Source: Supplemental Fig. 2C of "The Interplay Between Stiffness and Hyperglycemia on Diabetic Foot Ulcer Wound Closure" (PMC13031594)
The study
The authors grow adult human dermal fibroblasts on fibronectin-coated PDMS of about 57 kPa (normal plantar skin stiffness) or 90 kPa (diabetic), in 5.5 or 11.1 mM glucose. Lifting off a 1 mm round PDMS mask leaves a cell-free circular gap, the model wound, and they test how stiffness and glucose affect cell migration.

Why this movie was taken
It is one of four tracking movies (2A–D), one representative wound per condition. Going by panel order, this is probably diabetic stiffness with normal glucose (DsNg); the file does not say so. Nuclei carry the live DNA stain SPY595-DNA (grey, widefield fluorescence, 10x). Circles and lines are TrackMate detections and tracks, coloured by each track's mean speed. Single panel, cropped to a circle; one frame every 10 min for 48 h, clock in h. The bar is unlabelled; the matching figure gives 500 µm, which seems large for a 1 mm wound.

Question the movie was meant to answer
How do individual cells move after the mask is removed, in what directions and at what speeds, and does this vary with position and time?

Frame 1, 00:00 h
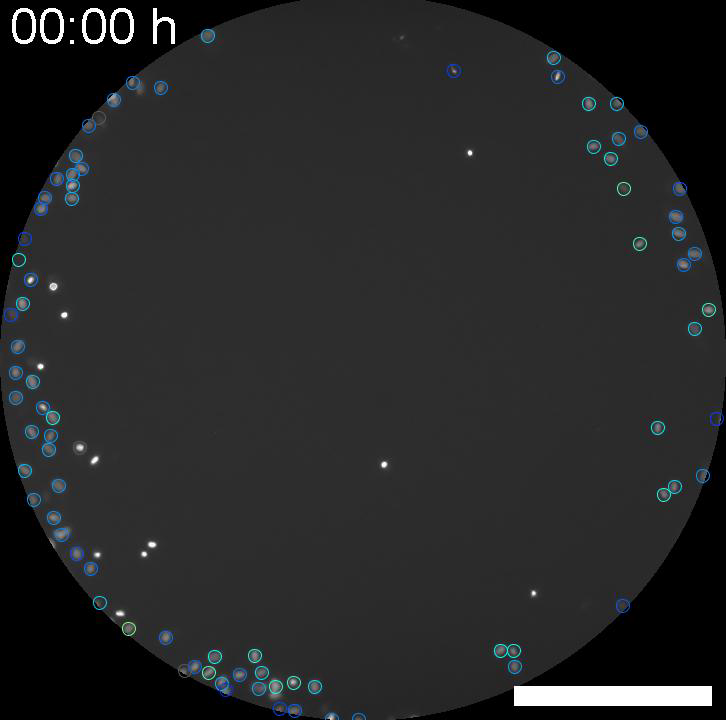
Adult human dermal fibroblasts, the cells that repopulate and rebuild wounded dermis, border a gap left by lifting the PDMS mask. No cells were cut, so the main cue is probably open space rather than damage signals. Fibroblasts usually crawl as loosely connected individuals: actin pushes a lamellipodium forward, integrins grip fibronectin, and myosin II pulls the body and nucleus along. Because adhesions and myosin tension respond to substrate stiffness, and glucose can alter metabolism and oxidative stress, either could change speed or persistence. This well probably tests the stiffer, diabetic-like substrate in normal glucose.

At 0 h the wound is open and closure has not begun. SPY595-DNA shows nuclei almost only around the rim, with an essentially empty centre. The margin is uneven: fibroblasts are crowded along the left and lower-left edge but sparse elsewhere, so neighbour contact and the supply of migrants differ around the wound. The small, intensely stained bodies, some inside the gap and mostly untracked, are probably condensed nuclei of dead or loosely attached cells, though debris is possible. Only nuclei are labelled, so protrusions and polarity are invisible, and the circle shades give each track's mean speed, not speed at this moment.

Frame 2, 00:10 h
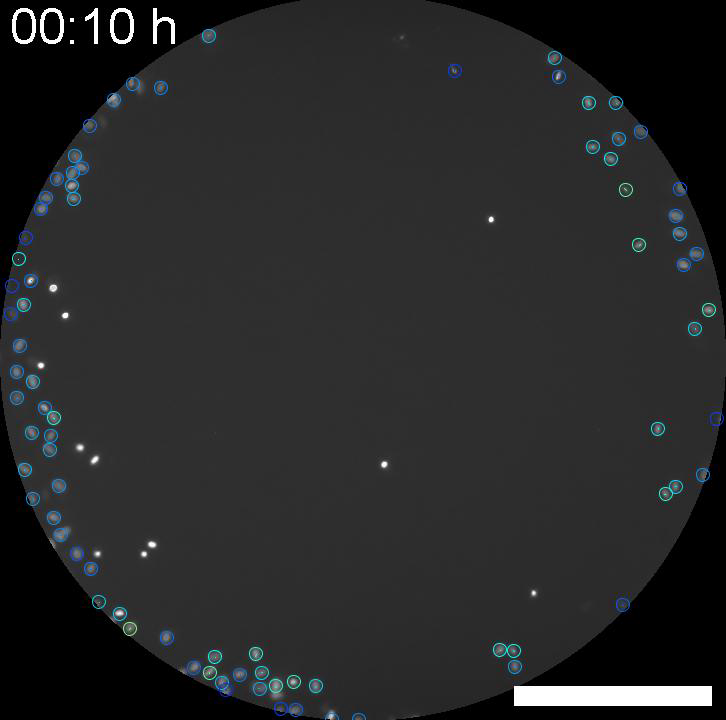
The fibroblasts have not visibly begun to close the wound. Most SPY595-DNA nuclei shift by only a few micrometres at most, in no shared direction, which is hard to separate from detection jitter. Fibroblasts on other substrates typically crawl at a fraction of a micrometre per minute, so ten minutes is short for a nucleus to show a heading. Cells may already be spreading lamellipodia into the gap, since the nucleus moves only when myosin and the cytoskeleton pull it along, but a nuclear stain cannot show this.

The exception is one intensely stained, untracked body inside the gap, which appears to travel about 100 µm (more if the bar is 500 µm). That is far too fast for crawling, so it is probably a loose dead cell or debris carried by the medium. Similar bodies elsewhere stay put, so those are probably stuck or settled, and the stage did not shift. One near the lower-left rim is now tracked, so some tracks may not represent migrating fibroblasts.

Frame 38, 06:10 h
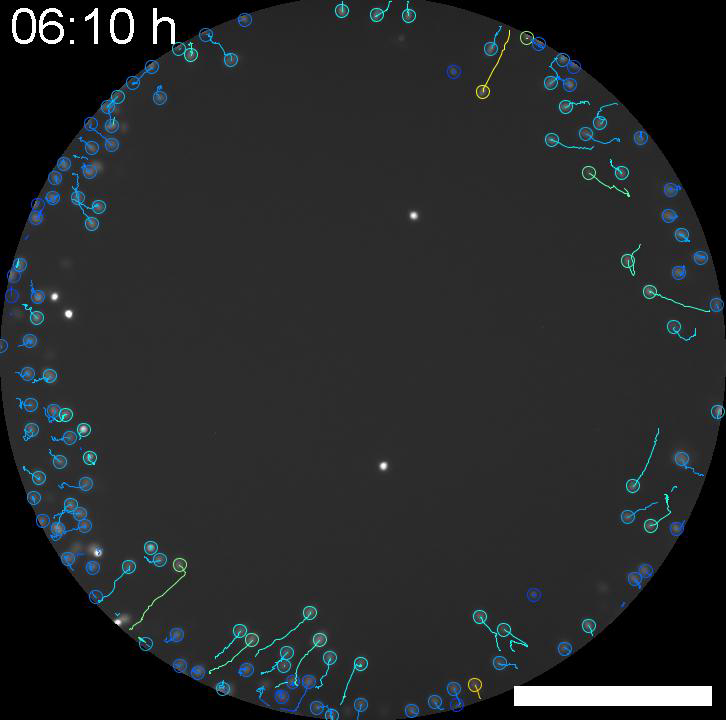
The fibroblasts have polarised and begun invading the gap, though the centre still holds no migrating cells. They mobilise gradually rather than all at once: a few nuclei at the lower and right edges advance within the first hour or two while most barely shift, and the share moving inward by more than 5 µm per hour rises from about one-fifth at the start to over one-third by 6 h (for a 1 mm wound). The slower starters were probably still spreading and building front-rear polarity. The leading neighbours along the lower edge share slanting inward headings with long, fairly straight tracks, at roughly 0.2-0.3 µm/min. Nuclei on the crowded left rim take shorter, more winding paths, and some cells on the right move along the rim. Contact inhibition could restrain crowded cells, but the lower edge is crowded too, so density alone does not explain it. Additional nuclei appear at the rim, mostly cells entering the crop; I see no clear division.

Several intensely stained bodies near the lower-left rim dim and become tracked nuclei, so those were probably living, rounded cells that attached and flattened. The immobile central body still looks dead or like debris.

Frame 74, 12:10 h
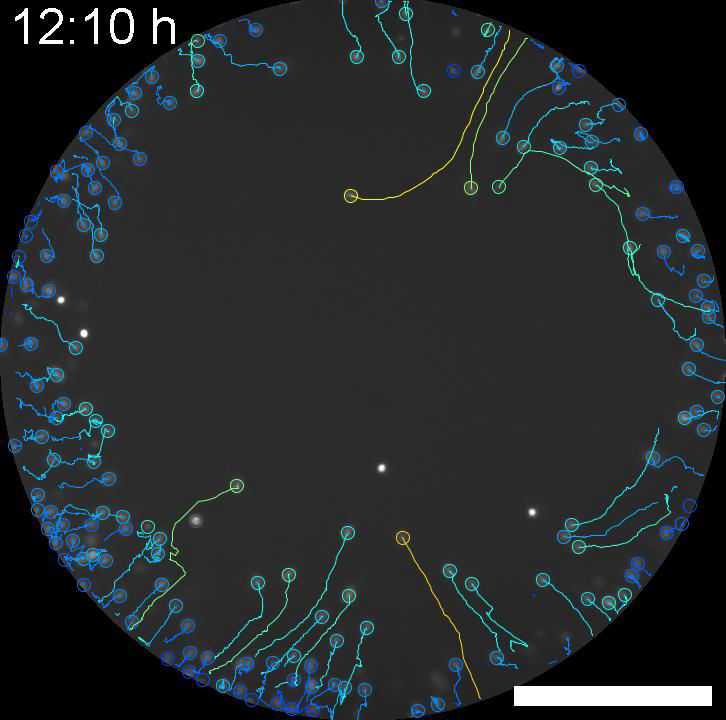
The fibroblasts now invade mainly as fast individuals and loose files, not as a closed front, and the centre remains unpopulated. Two front cells, from the top right and the bottom, advance at roughly 0.6-0.7 µm/min, about double their lower-edge neighbours, if the wound is 1 mm. Their long, smooth paths suggest a stable front-rear axis. Behind the upper-right front, several nuclei follow one another along the same arc, and three at the lower right move in parallel. They may keep contact with neighbours or follow deposited matrix, but nuclei alone cannot show which.

The lower-left front cell stalls beside two neighbours until about 9 h, then breaks away, briefly reaching about 1 µm/min. That fits contact inhibition of locomotion: collapse of a touching protrusion and repolarisation toward free space. Left-rim cells still creep and wander, so invasion remains uneven. More nuclei populate the lower-left rim, most likely by entry from outside; no division is clear.

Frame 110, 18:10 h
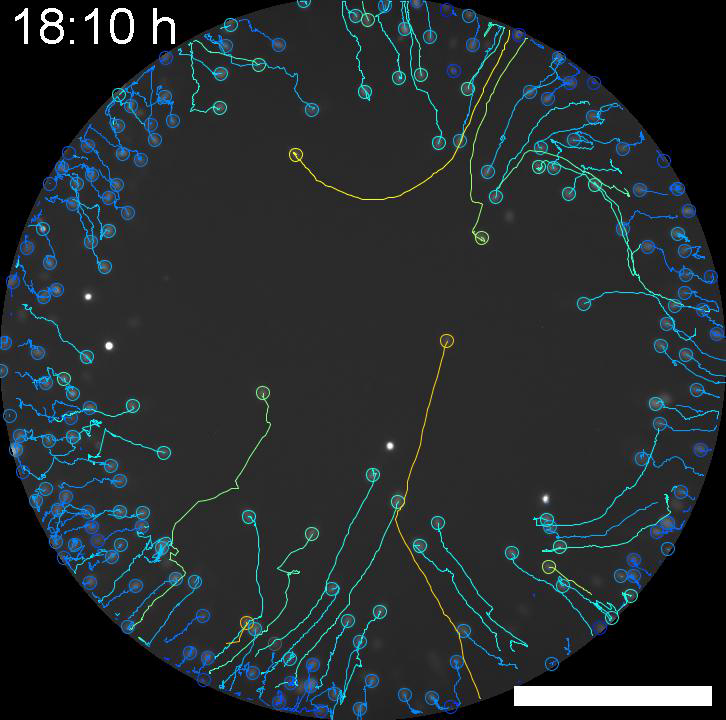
The fibroblasts keep invading as individuals, but persistence now varies most at the front, and the first cell nears the wound centre. The leader from the bottom slows as it turns at about 13-14 h, then re-polarises and speeds up to roughly 1 µm/min, if the wound is 1 mm. The top-right leader instead decelerates and is nearly stationary by 17-18 h, although its track shade still reports a high mean. The lower-left breakaway zigzags, pausing between sharp turns. None of these has a neighbour nearby, so contact inhibition is unlikely; more probably one protrusion collapses and another takes over.

Another lower front cell halts from about 15 h beside the intensely stained central body, which shifts inward as the cell arrives. I called that body immobile; it is probably loosely attached and may be nudged by an unlabelled lamellipodium. The lower-right trio also stalls and partly backtracks near a similar body. The crowded left rim still lags, though two cells now break inward. On that rim, one SPY595-DNA nucleus brightens from about 17 h and two lie in its place at 17:50 h, probably the first division inside the crop.

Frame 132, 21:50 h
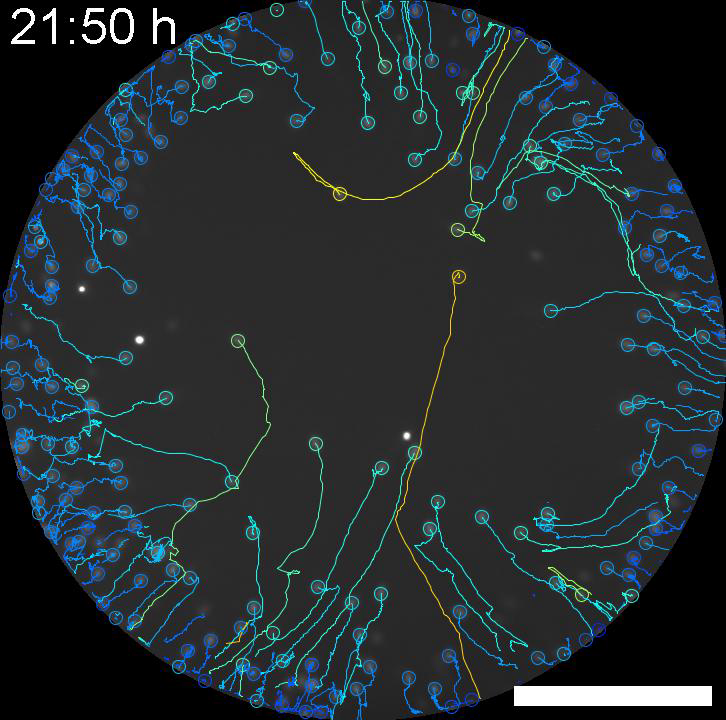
Cells from opposite sides have now nearly met across the gap, though the wound is still mostly empty. The bottom leader passes the centre, slows steadily from about 19 h, and stops by 21 h, facing the upper-right front cell with the nuclei only about 60 µm apart (for a 1 mm wound). Fibroblasts can span that distance, so unlabelled lamellipodia may be touching; contact inhibition would fit, but a spontaneous pause is possible.

The stalled top-right leader reverses at about 19 h and retraces its own path, despite free space ahead. Its front and rear have probably swapped, and matrix it left behind may guide it, so open space alone does not set direction. The lower-left breakaway still advances, and several lower and right-side cells also move inward.

The central stained body shifts again as a second cell arrives, another on the left moves beside an advancing cell, and the one by the lower-right trio drifts away. All three fit loose dead cells or debris.

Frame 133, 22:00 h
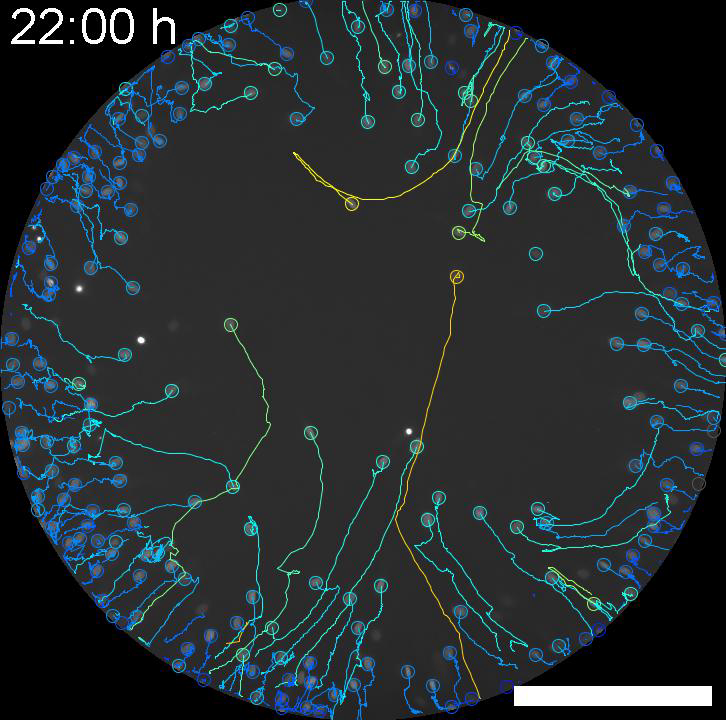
The fibroblasts keep the polarity they had, each moving along its own heading. The lower-left breakaway advances about 25 µm, the reversed top leader continues back almost along its old path, and lower and right-side cells also gain ground inward. For a 1 mm wound, the first two steps imply over 2 µm/min, about twice the fastest speed so far. A sudden shared burst is unlikely. Several small bodies also sharpen, so imaging was probably interrupted or refocused and more than ten minutes may have passed.

The bottom leader and the upper-right front cell barely move, their nuclei still about 60 µm apart. The longer standstill favours contact inhibition over a brief pause, without proving it.

On the right of the gap, a blurred, untracked body now appears as a tracked nucleus. It may be a rounded cell that settled and attached ahead of the front, although refocusing could contribute; this cell did not visibly crawl in from the rim over this interval.

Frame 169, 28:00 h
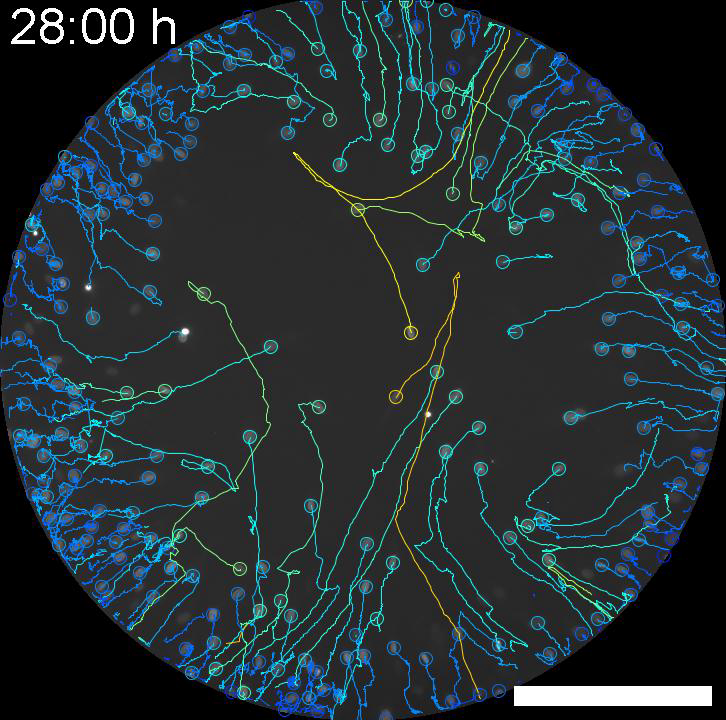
The fibroblasts now populate the wound centre, and the facing pair separates as contact inhibition would predict. Soon after 22 h the bottom leader swaps front and rear, backtracks at about 0.5 µm/min (for a 1 mm wound), then leaves its old path. The upper-right front cell stays put until about 24 h, when a follower draws up beside it. It then veers off sideways and the follower takes over the inward route. Unlabelled lamellipodia probably touched, collapsed and re-formed on free sides.

The crowded lower-left rim also proliferates: one SPY595-DNA nucleus condenses at about 23:40 h, and two compact bodies draw apart at 24:20-24:40 h, a clear division.

The reversed top leader abandons its old path and curves into the centre, which weakens my matrix-guidance idea. The lower-left breakaway slows and backtracks by 28 h with no obvious neighbour, so pauses also arise spontaneously.

The settled right-hand cell now crawls inward, confirming it is alive. On the left, a stained body travels about 60 µm with an advancing cell, so it is probably stuck to that cell and carried along.

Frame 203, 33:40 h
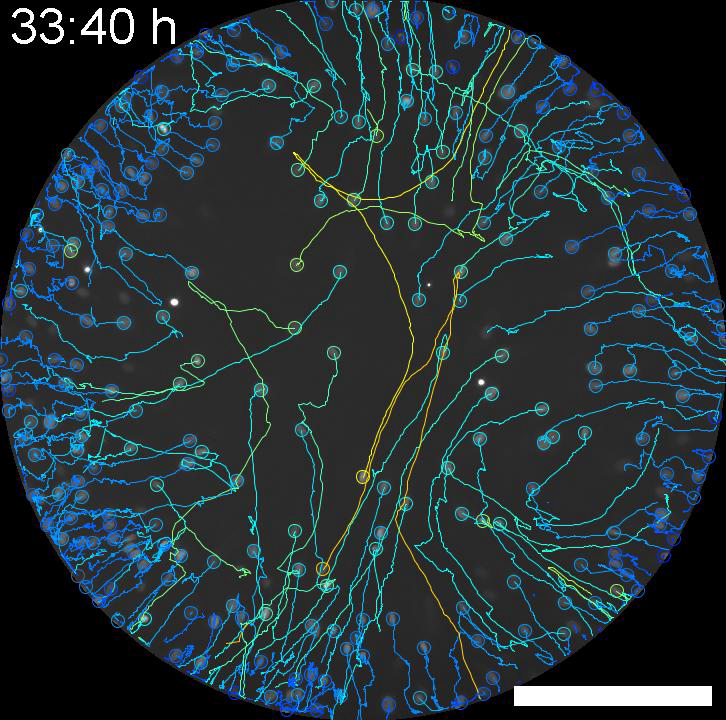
The fibroblasts now meet in two-way traffic, and division adds cells at several places. The bottom leader turns fully around and returns toward its starting edge at about 0.6-0.9 µm/min (for a 1 mm wound), against oncoming lower-edge cells. The top leader follows almost the same route roughly 130 µm behind. Matrix or fibronectin remodelled by the first cell may guide the second, so I dismissed trail guidance too readily; motile cells of other types do leave lasting footprints that steer later movement (PMC8257581). A long unlabelled contact or coincidence remains possible.

In the lower-right interior, one SPY595-DNA nucleus brightens and compacts at about 31:30 h, then two adjacent nuclei replace it by 32:20 h. Nearer the rim, a lower-right nucleus splits at about 28:10 h and a lower-edge one at about 31:50 h. A condensed, bright nucleus in the upper-left crowd at 33:40 h also looks mitotic.

The lower-left breakaway re-polarises and heads inward, while the sideways-veering upper-right cell enters the empty upper-left interior. The central stained body travels with an advancing lower cell, and the left one follows its partner's reversal, supporting attachment rather than free drift.

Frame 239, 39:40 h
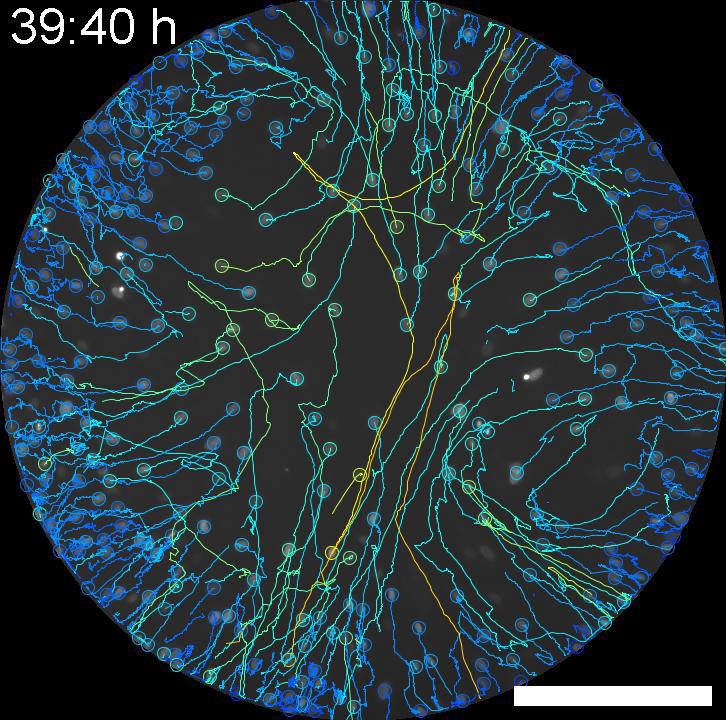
The fibroblasts keep filling the wound from several sides, apparently crawling over one another as well as dividing. The top leader follows the bottom leader's route until about 36 h, then creeps at under 0.2 µm/min (for a 1 mm wound). A second nucleus is tracked beside it from 37:40 h, but it is a newcomer rather than a daughter: a blurred nucleus approaches from the lower left for over an hour at about 1 µm/min, comes into focus and continues toward the centre, while the leader's nucleus stays single. The blur suggests that the newcomer's nucleus lay above the focal plane, possibly because it crossed its neighbours.

Two divisions are clear: a condensed SPY595-DNA nucleus in the upper-left crowd splits at 33:50 h, and one right of centre brightens from about 38 h and has become two by 39:30 h.

The bottom leader slows to roughly 0.3-0.4 µm/min as it re-enters the lower crowd, probably restrained by contacts. A left-rim cell instead crosses to the top-side cells, against their inward movement, while several of those turn into the emptier upper left. The lower-left breakaway lingers, then backtracks, so local repolarisation still overrides any common inward direction. Stained bodies move beside blurred nuclei, favouring attachment to living cells.

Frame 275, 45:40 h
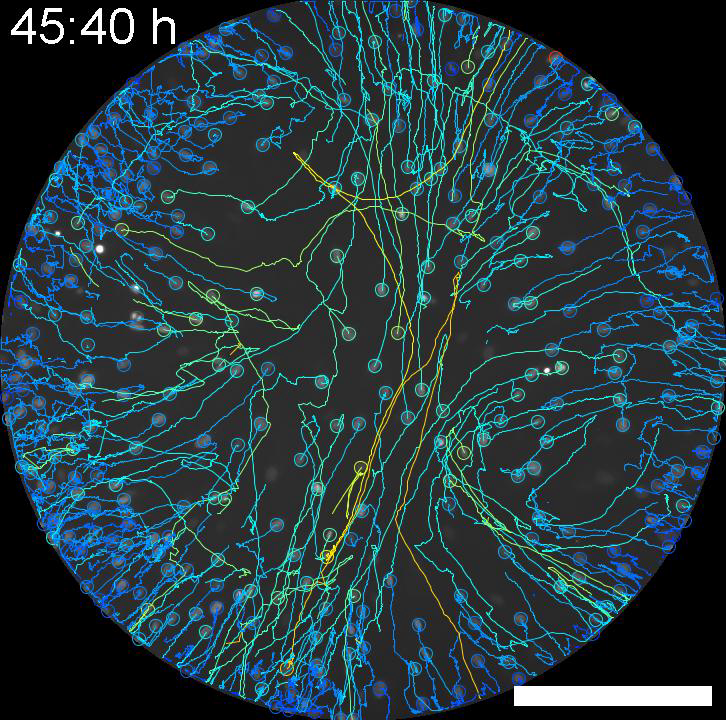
The fibroblasts now mix freely across the centre, and divisions become frequent. The top leader, almost stationary since 36 h, is one of them: its SPY595-DNA nucleus condenses and splits into two compact bodies at 42:30 h, and the daughters stay close together. Other nuclei condense and split near the right rim at 40:50 h, in the upper-right interior at 41:40 h and in the lower-left interior at 43:00 h. In the lower-right interior, a blurred nucleus slides clear of the one it overlapped at about 40:30 h, without condensing, so that close pair reflects overlapping cells rather than mitosis.

Not every encounter turns cells back. Two centre-left cells approach head-on, pass with nuclei about 35 µm apart at 42-44 h (for a 1 mm wound), then continue in opposite directions at roughly 0.3-0.4 µm/min. Their protrusions probably touch or slide past each other, so contact inhibition is not an all-or-none rule here.

Several top-side cells stream down a shared corridor through the centre, while a lower cell moves up beside them. Matrix left by earlier cells or alignment with neighbours could guide both. The bottom leader makes almost no net progress in the lower crowd, which fits restraint by contacts. A top-side cell stops and its nucleus brightens from about 44 h, so it may be entering mitosis.

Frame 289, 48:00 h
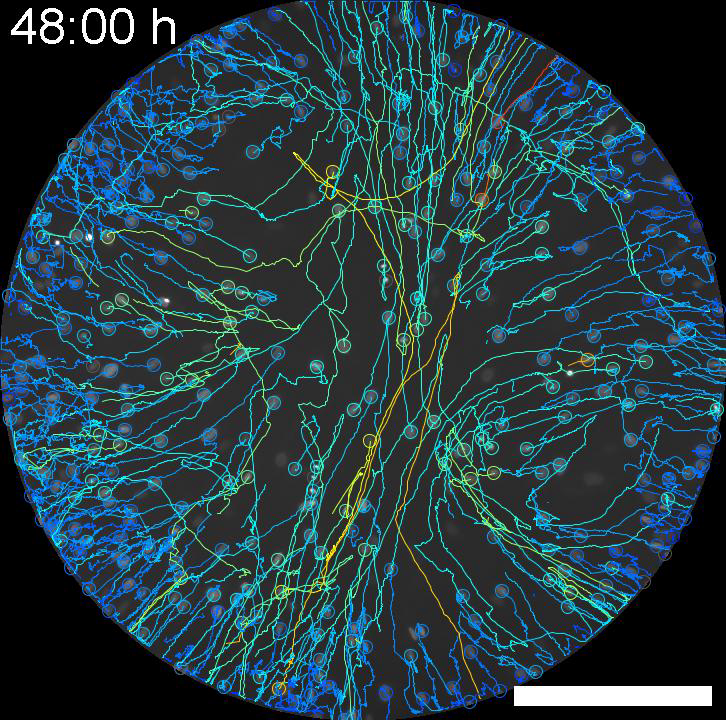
The fibroblasts end the movie dividing as well as crawling, with at least six divisions in the last two and a half hours, so proliferation now clearly helps populate the wound. Left of centre, one bright SPY595-DNA nucleus splits into two compact bodies at about 46:30 h, and tracked nuclei draw apart by 46:50 h. Even the crowded left rim divides: two nuclei there each separate into a close pair of compact bodies at 47:20 h. The bright top-side nucleus suspected of mitosis gives way to two by 47 h, a right-hand one splits at 46:00 h, and a lower-central nucleus condenses and is probably divided by 47:40 h. High mean speeds on some new tracks are probably brief post-division separation, not sustained crawling.

In the central corridor, an inward-moving lower cell passes an oncoming top-side cell with nuclei about 20 µm apart (for a 1 mm wound), then speeds up to roughly 0.9 µm/min. Contact must have been likely, so crowding again fails to force reversal. Another top-side cell there stops, and its nucleus splits at 47:50 h.

By 48 h, the left rim has produced mostly winding tracks with little net progress, the corridor faster and straighter ones. Nucleus-free patches remain, so complete closure cannot be judged from nuclei alone.

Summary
Adult human dermal fibroblasts repopulate the gap mainly by crawling as individuals and loose files, with division contributing increasingly. In general, actin extends a lamellipodium, integrins grip fibronectin and myosin II pulls the nucleus, but only nuclei are labelled here. Cells mobilise gradually over about 6 h, probably as they spread and polarise at different rates. By 12 h, a few front cells lead at about 0.6-0.7 µm/min (for a 1 mm wound), while the crowded left rim creeps. Near 22 h, cells from opposite sides stop about 60 µm apart, then separate, as contact inhibition of locomotion would predict. By 33:40 h, traffic runs both ways through the centre; later, some cells pass closely without reversing. A probable division appears on the left rim at 17:50 h and a clear one at the lower-left rim at 24:20 h; divisions become frequent after 40 h, and the top leader itself divides at 42:30 h. Nuclei then occupy much of the gap, but nucleus-free patches remain. Without a cytoplasmic or membrane label, complete closure cannot be judged.

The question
The movie answers this partly. Most early tracks head inward (12:10 h), but some cells follow the rim, stall or reverse (22:00 h). By 33:40 h, many move outward or across the wound. The typical nucleus shifts only about 5 µm net in an hour; advancing cells travel at 0.2-0.4 µm/min and leaders briefly reach about 1 µm/min, all for a 1 mm wound. The bar's stated 500 µm would nearly double these values, but in a companion movie from the study a labelled 500 µm bar spans half the wound, which favours 1 mm. Position matters: left-rim tracks wind and gain little ground, central ones are faster and straighter (48:00 h). Each track's shade averages time away, and a probable imaging interruption, shared by two companion wells, makes speeds near 22:00 h unreliable. One wound cannot show stiffness or glucose effects.

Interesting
1. The top leader retraces much of the bottom leader's route, and a central corridor carries opposing traffic. Earlier cells may have left or remodelled matrix that guides later ones; other motile cells leave long-lived footprints that steer later movement (PMC8257581). I am moderately unsure, because elongated neighbours could also guide them. Live-labelled fibronectin and trail ablation would test this.

2. Contact outcome may change: the pair near 22 h separates, whereas later cells pass with nuclei 20-35 µm apart, and some blurred nuclei cross or overlap others. Crowding, alignment or collision angle might weaken contact inhibition; elsewhere, head-to-side collisions without lamellar overlap need not trigger it (PMC4761371). Confidence is low, from few encounters. Membrane labelling and scoring contact angle, local density and outcome would test it.

3. Small, intensely stained bodies behave differently: some become tracked nuclei and apparently attach, while others travel with crawling cells. A blurred nucleus also settles ahead of the right-hand front. Floating survivors may therefore seed the gap, and fibroblasts may carry or engulf dead cells. I am fairly confident of the first, less of the second. Washing the wells, viability dyes and confocal imaging would separate these.

